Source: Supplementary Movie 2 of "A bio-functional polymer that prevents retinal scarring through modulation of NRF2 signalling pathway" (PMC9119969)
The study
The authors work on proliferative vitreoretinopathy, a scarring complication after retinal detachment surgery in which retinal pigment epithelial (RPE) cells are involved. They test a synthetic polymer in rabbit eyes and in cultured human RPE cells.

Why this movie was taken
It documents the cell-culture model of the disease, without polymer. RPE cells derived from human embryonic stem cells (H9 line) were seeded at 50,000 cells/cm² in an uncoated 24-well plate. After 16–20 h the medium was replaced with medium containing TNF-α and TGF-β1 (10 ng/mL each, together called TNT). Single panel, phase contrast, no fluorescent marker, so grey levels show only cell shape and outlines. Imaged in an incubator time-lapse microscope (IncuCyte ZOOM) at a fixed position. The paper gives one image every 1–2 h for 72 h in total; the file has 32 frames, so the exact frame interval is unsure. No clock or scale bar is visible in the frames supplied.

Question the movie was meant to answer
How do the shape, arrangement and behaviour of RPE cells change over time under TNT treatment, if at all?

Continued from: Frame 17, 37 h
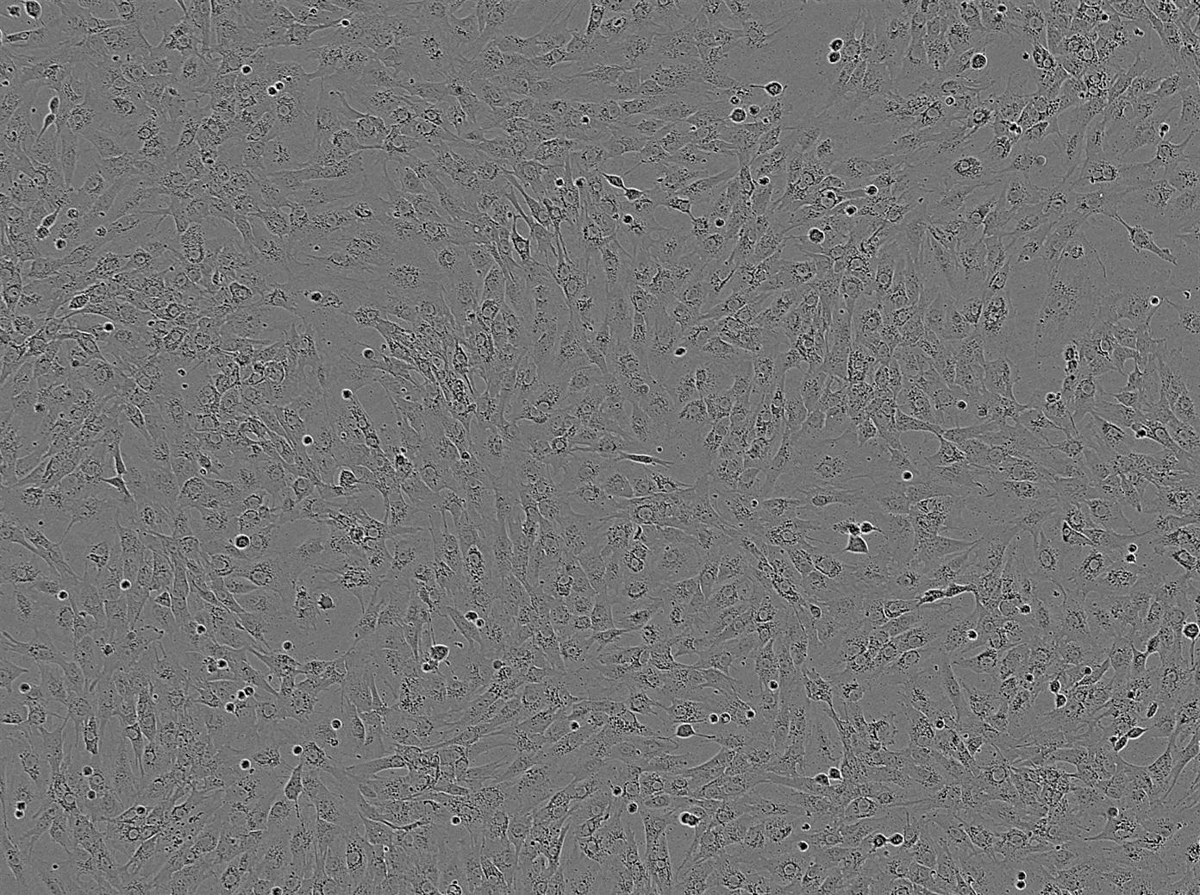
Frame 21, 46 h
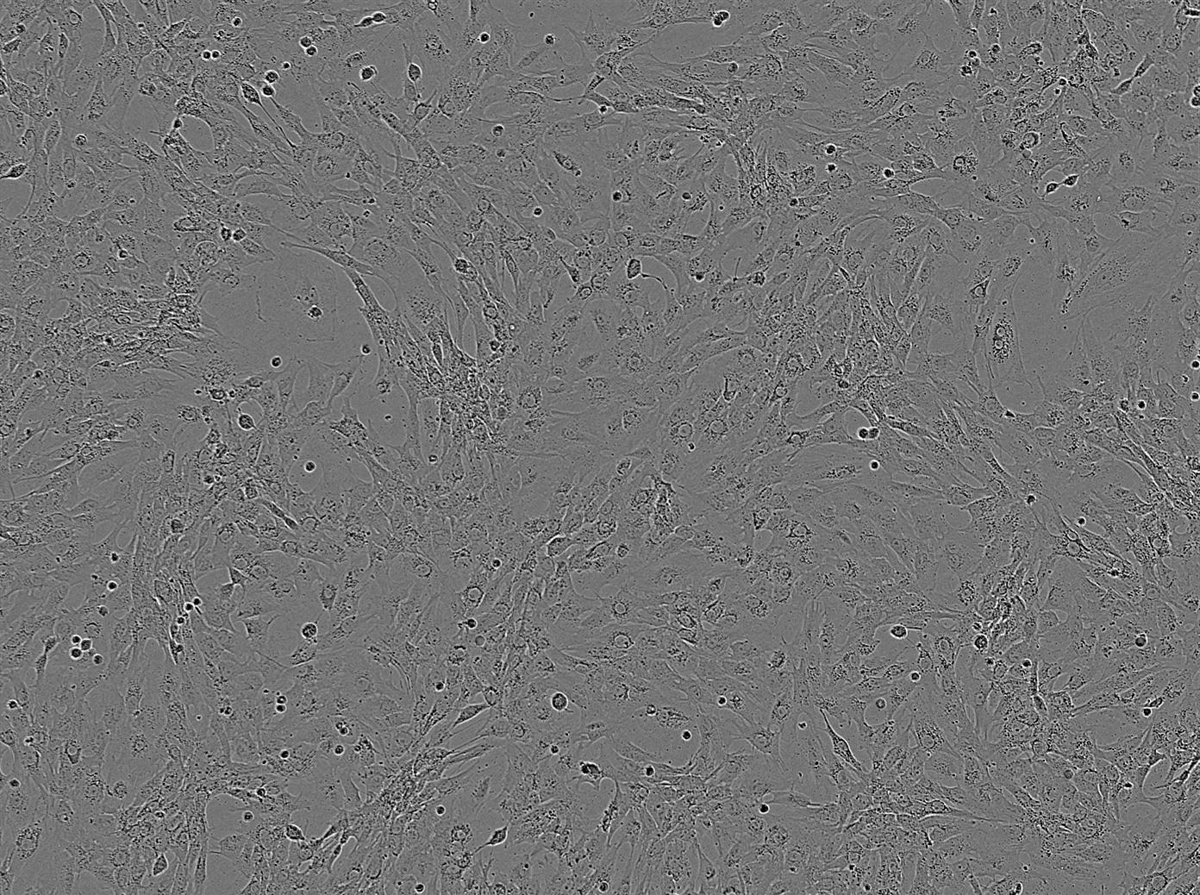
The RPE layer is segregating into dense, aligned cords and thinner areas, a stronger sign of collective contractility than before. The central strand thickens from 42 h, and by 46 h taut spindles form its sharp edge beside a thinly covered area occupied by a very broad, flat cell. On the other side of the field, polygonal neighbours at 37 h give way to parallel streams and a compact knot, clearest at 44–46 h. Actomyosin pulling through cell–cell contacts and secreted matrix probably gathers the cells, as TGF-β1-driven myofibroblasts do elsewhere. Migration along aligned neighbours could also contribute, and the layer as a whole has not retracted.

Cells are probably also dividing often. A waist-joined bright pair is present at 42 h, and at 44 h at least five evenly matched round pairs lie in the central region, several where flat cells lay at 42 h; most are gone by 46 h without leaving obvious holes. This favours division over death, so proliferation is probably adding to the crowding. The trio seen at 37 h is gone by 39 h, and single angular cells at 42 h have likewise flattened or changed by 44 h, so these shapes remain transient and probably include cells entering or leaving mitosis as well as any that are contracting.

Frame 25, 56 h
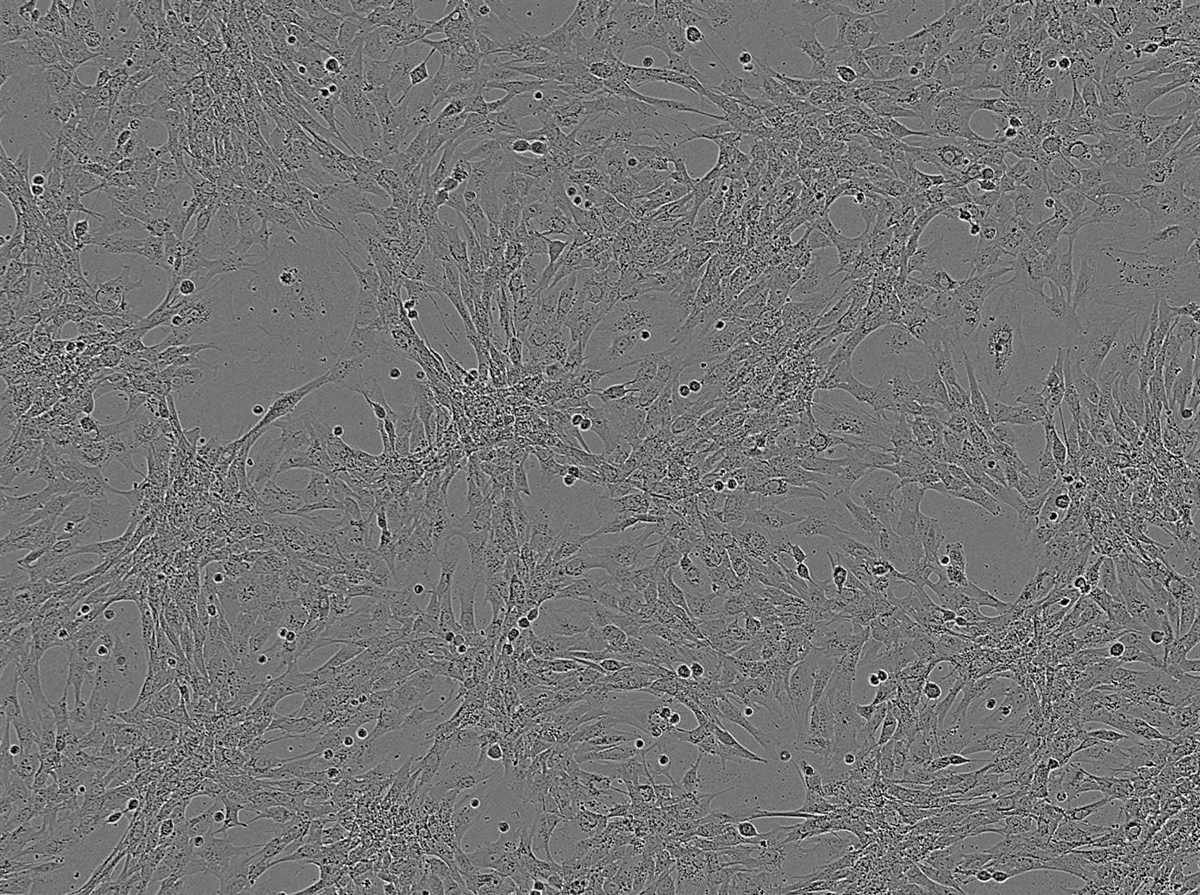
The RPE layer is now pulling itself apart into dense nodes linked by taut strands, the clearest sign so far of collective contraction. From 49 h the central strand compacts into a knot, and by 51–53 h spindles radiate from it. A second node follows nearby, where loosely parallel cells at 51 h converge into a dense mass by 56 h. The space between them thins and opens, crossed at 56 h by a narrow, stretched cellular bridge.

Many openings now have smooth, concave edges pinned at pointed corners. Such arcs usually form when actomyosin tension runs along a margin held at a few strong adhesions. Junctions and shared matrix probably transmit that pull, though directed migration into the nodes could contribute. Two very broad, flat cells beyond the central node stay almost in place while their neighbours gather, so contraction or anchorage varies between cells.

Local retraction is therefore under way, without wholesale detachment. It resembles PVR membrane contraction and fits a myofibroblast-like state, but that identity remains unproven without markers.

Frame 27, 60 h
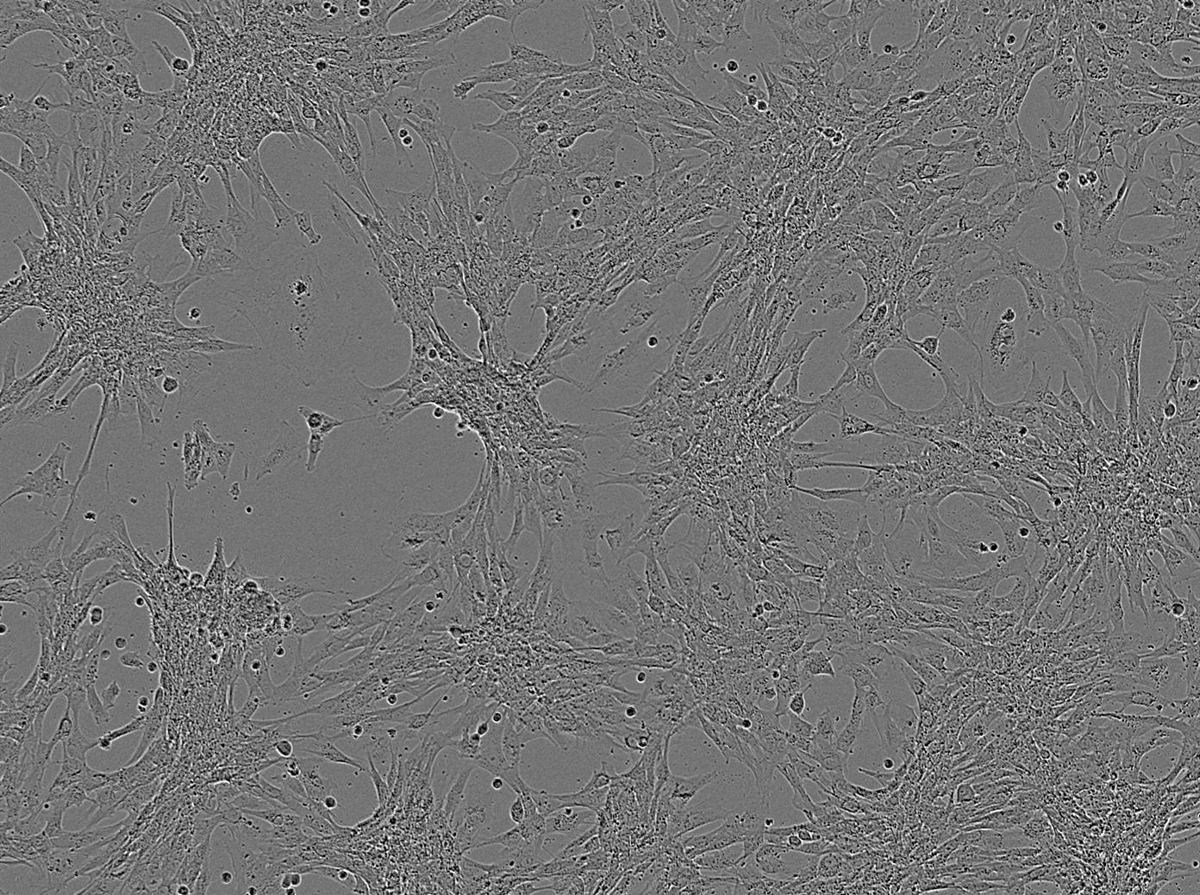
The contracting RPE layer has now begun to tear: tension between nodes has outrun adhesion. The narrow bridge seen at 56 h is gone by 58 h, but a thin cell sheet still joins the node beside the opening to the central node. Between 58 and 60 h much of that sheet gives way, its cells withdraw into dense masses, and a wide bare area is exposed. So abrupt a change fits stored actomyosin tension released when junctions, matrix or substrate adhesions fail, better than steady migration alone.

The retreating mass ends in a blunt, thickened edge with taut spikes, probably retraction fibres still anchored to the plastic, and rounded cells there may be detaching or dying. A few small angular cells are stranded in the gap, and the broad flat cell above it stays put, so some substrate adhesions outlasted their neighbour contacts.

Elsewhere, taut parallel strands now join two compacting nodes, so the layer remains connected and under tension. This strengthens the case for PVR-like contraction; myofibroblast identity still needs markers.

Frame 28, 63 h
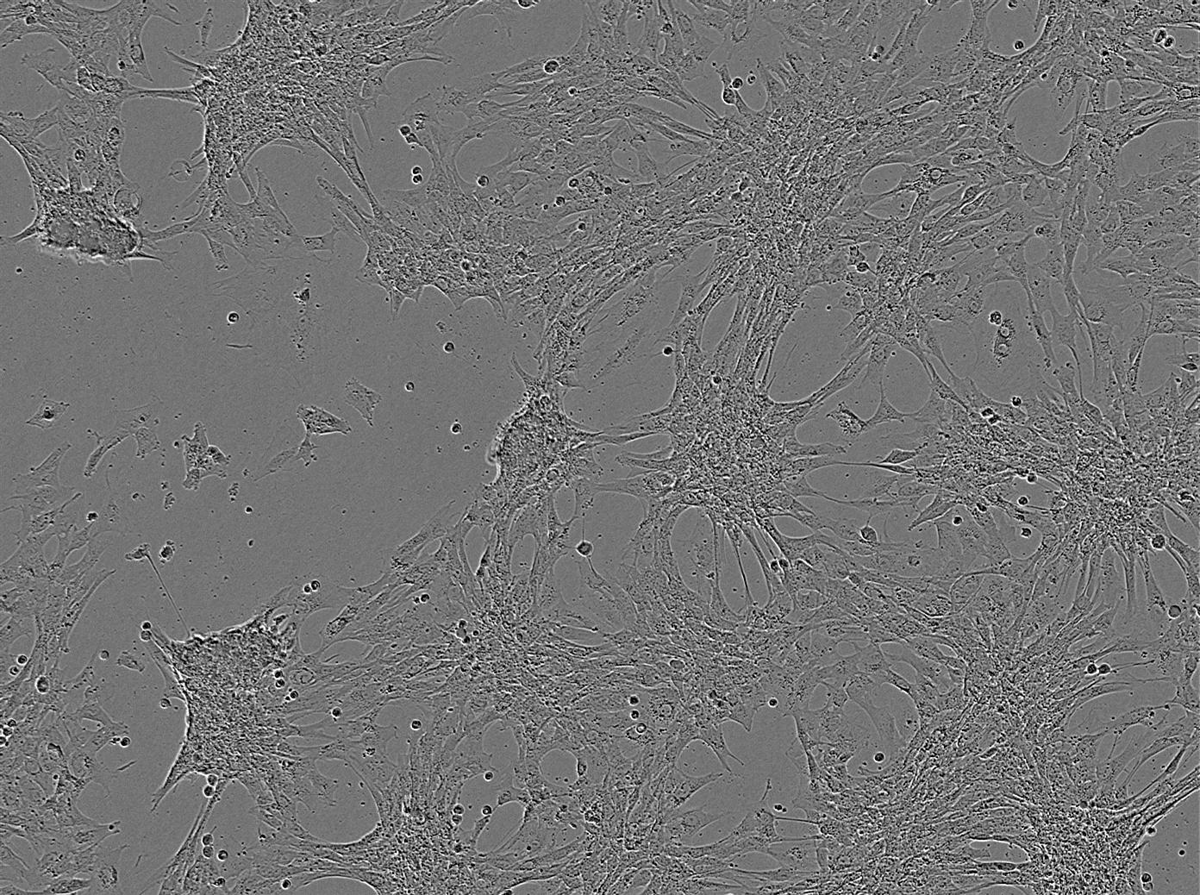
The RPE layer's tear is spreading as one connection after another fails and the freed ends recoil into compact masses. The long strand joining the upper-left node to the cells below is gone, and that node has withdrawn upward into a small, thick-edged clump. Beside the opening, the central node has lost most of its upper strands: it pulls back toward the neighbouring dense node, while the cells above retreat to a scalloped margin pinned at points. The mass below the opening has also compacted and separated from the flatter cells beside it, trailing a long retraction fibre.

Stored actomyosin tension, released when junctions, matrix or adhesions fail, probably drives this; each break may shift load onto the remaining links. Stranded cells and flat cells left along the edge show that some substrate adhesions held. The thick edges suggest piling up or lifting from the plastic. A new gap in the lower-right corner suggests retraction is starting elsewhere too, although most of the layer remains connected.

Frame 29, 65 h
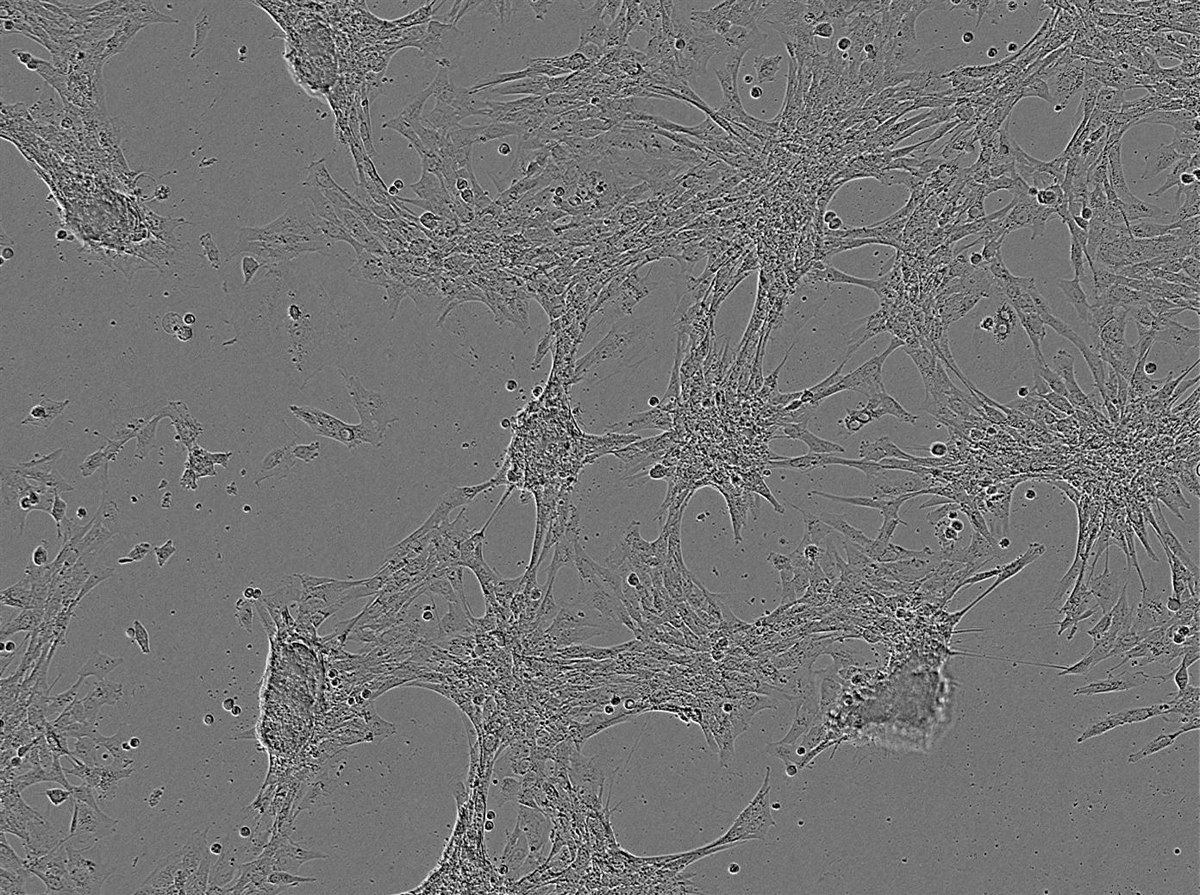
The RPE layer's failure has become multifocal: the retraction foreshadowed by the small lower-right gap has now cleared that whole corner. Within about 2 h, its dense mass has recoiled up and inward into a thick clump whose blurred edge suggests it is balling up and lifting out of the focal plane. Spindles stranded opposite, still pointing toward it, and taut fibres on its margin probably mark where cell–cell or matrix links broke before substrate adhesions did. Such speed again favours release of stored actomyosin tension over migration.

Elsewhere, the mass below the first opening rolls inward into a thick-edged clump, while smooth arched holes open beside it, leaving cells in narrow, loaded cords. The two upper-left clumps have also lost their connecting cells and drawn apart.

Cells stranded in the first gap have changed shape and some now touch, so they are alive and motile rather than debris. The layer is becoming separated aggregates joined by cords, resembling PVR membrane contraction.

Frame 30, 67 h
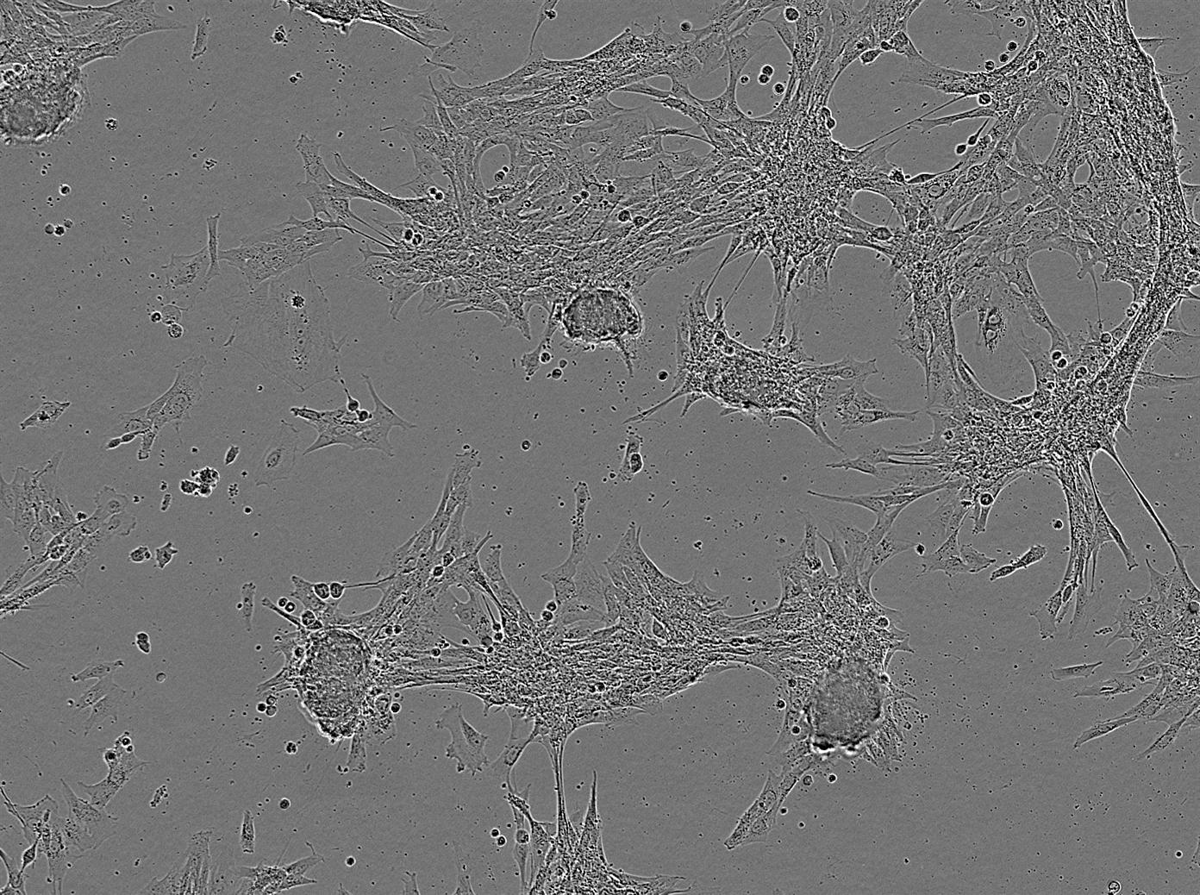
The RPE layer has now split into separate contracting islands, because the last links between its central nodes and the lower band have failed. The left central node lost its lower strands and its tie to its neighbour, then recoiled upward and balled into a compact, thick-edged clump. The other node was pulled the same way and flattened along its freed edge. Pointed cells on the lower band still aim toward the lost nodes, and a few are stranded between, so rupture again left some substrate adhesions intact.

The lower band stays connected, and the rounded clumps at its two ends have moved closer together while the cells between them align. Shortening of an intact strip fits active actomyosin contraction as well as passive recoil. Its stalk to the cells below has thinned to a narrow cord.

Retraction also reaches the right-hand side, where loose cells have gathered into a dense, sharp-edged cable. The broad flat cell beside the first gap remains spread, so cells still differ in contraction or anchorage.

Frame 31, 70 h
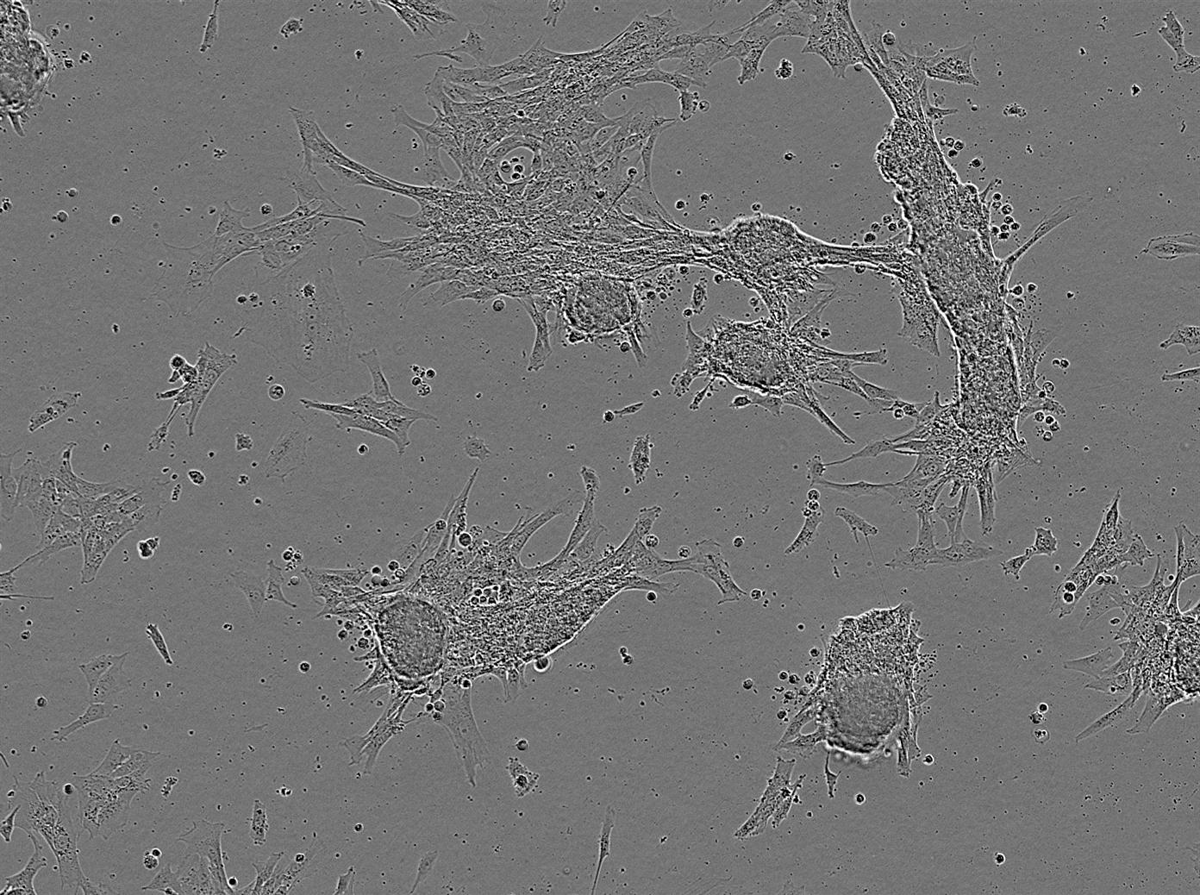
The RPE network on the right has collapsed from an open mesh into one thick column, so retraction has now reached almost the whole field. At 67 h thin cells and arched holes lay between the upper node and the right-hand cable; by 70 h they have been drawn into a dense, bright-edged mass, probably several cells deep and partly lifted. Its cords to the cells below have broken, while a taut bridge still ties it to the shrunken upper node. The link from that node to the one beneath has shortened and thickened, which favours active actomyosin shortening alongside recoil.

The lower band has also failed: its right-hand clump is now isolated and its left part has shortened into a compact mass, losing its lower stalk. Round cells line the column's edges, probably squeezed out or detached, some perhaps dying. Stranded spindles and the broad flat cell remain attached, so substrate adhesion is still uneven. The end state resembles PVR membrane contraction; myofibroblast identity remains inferred.

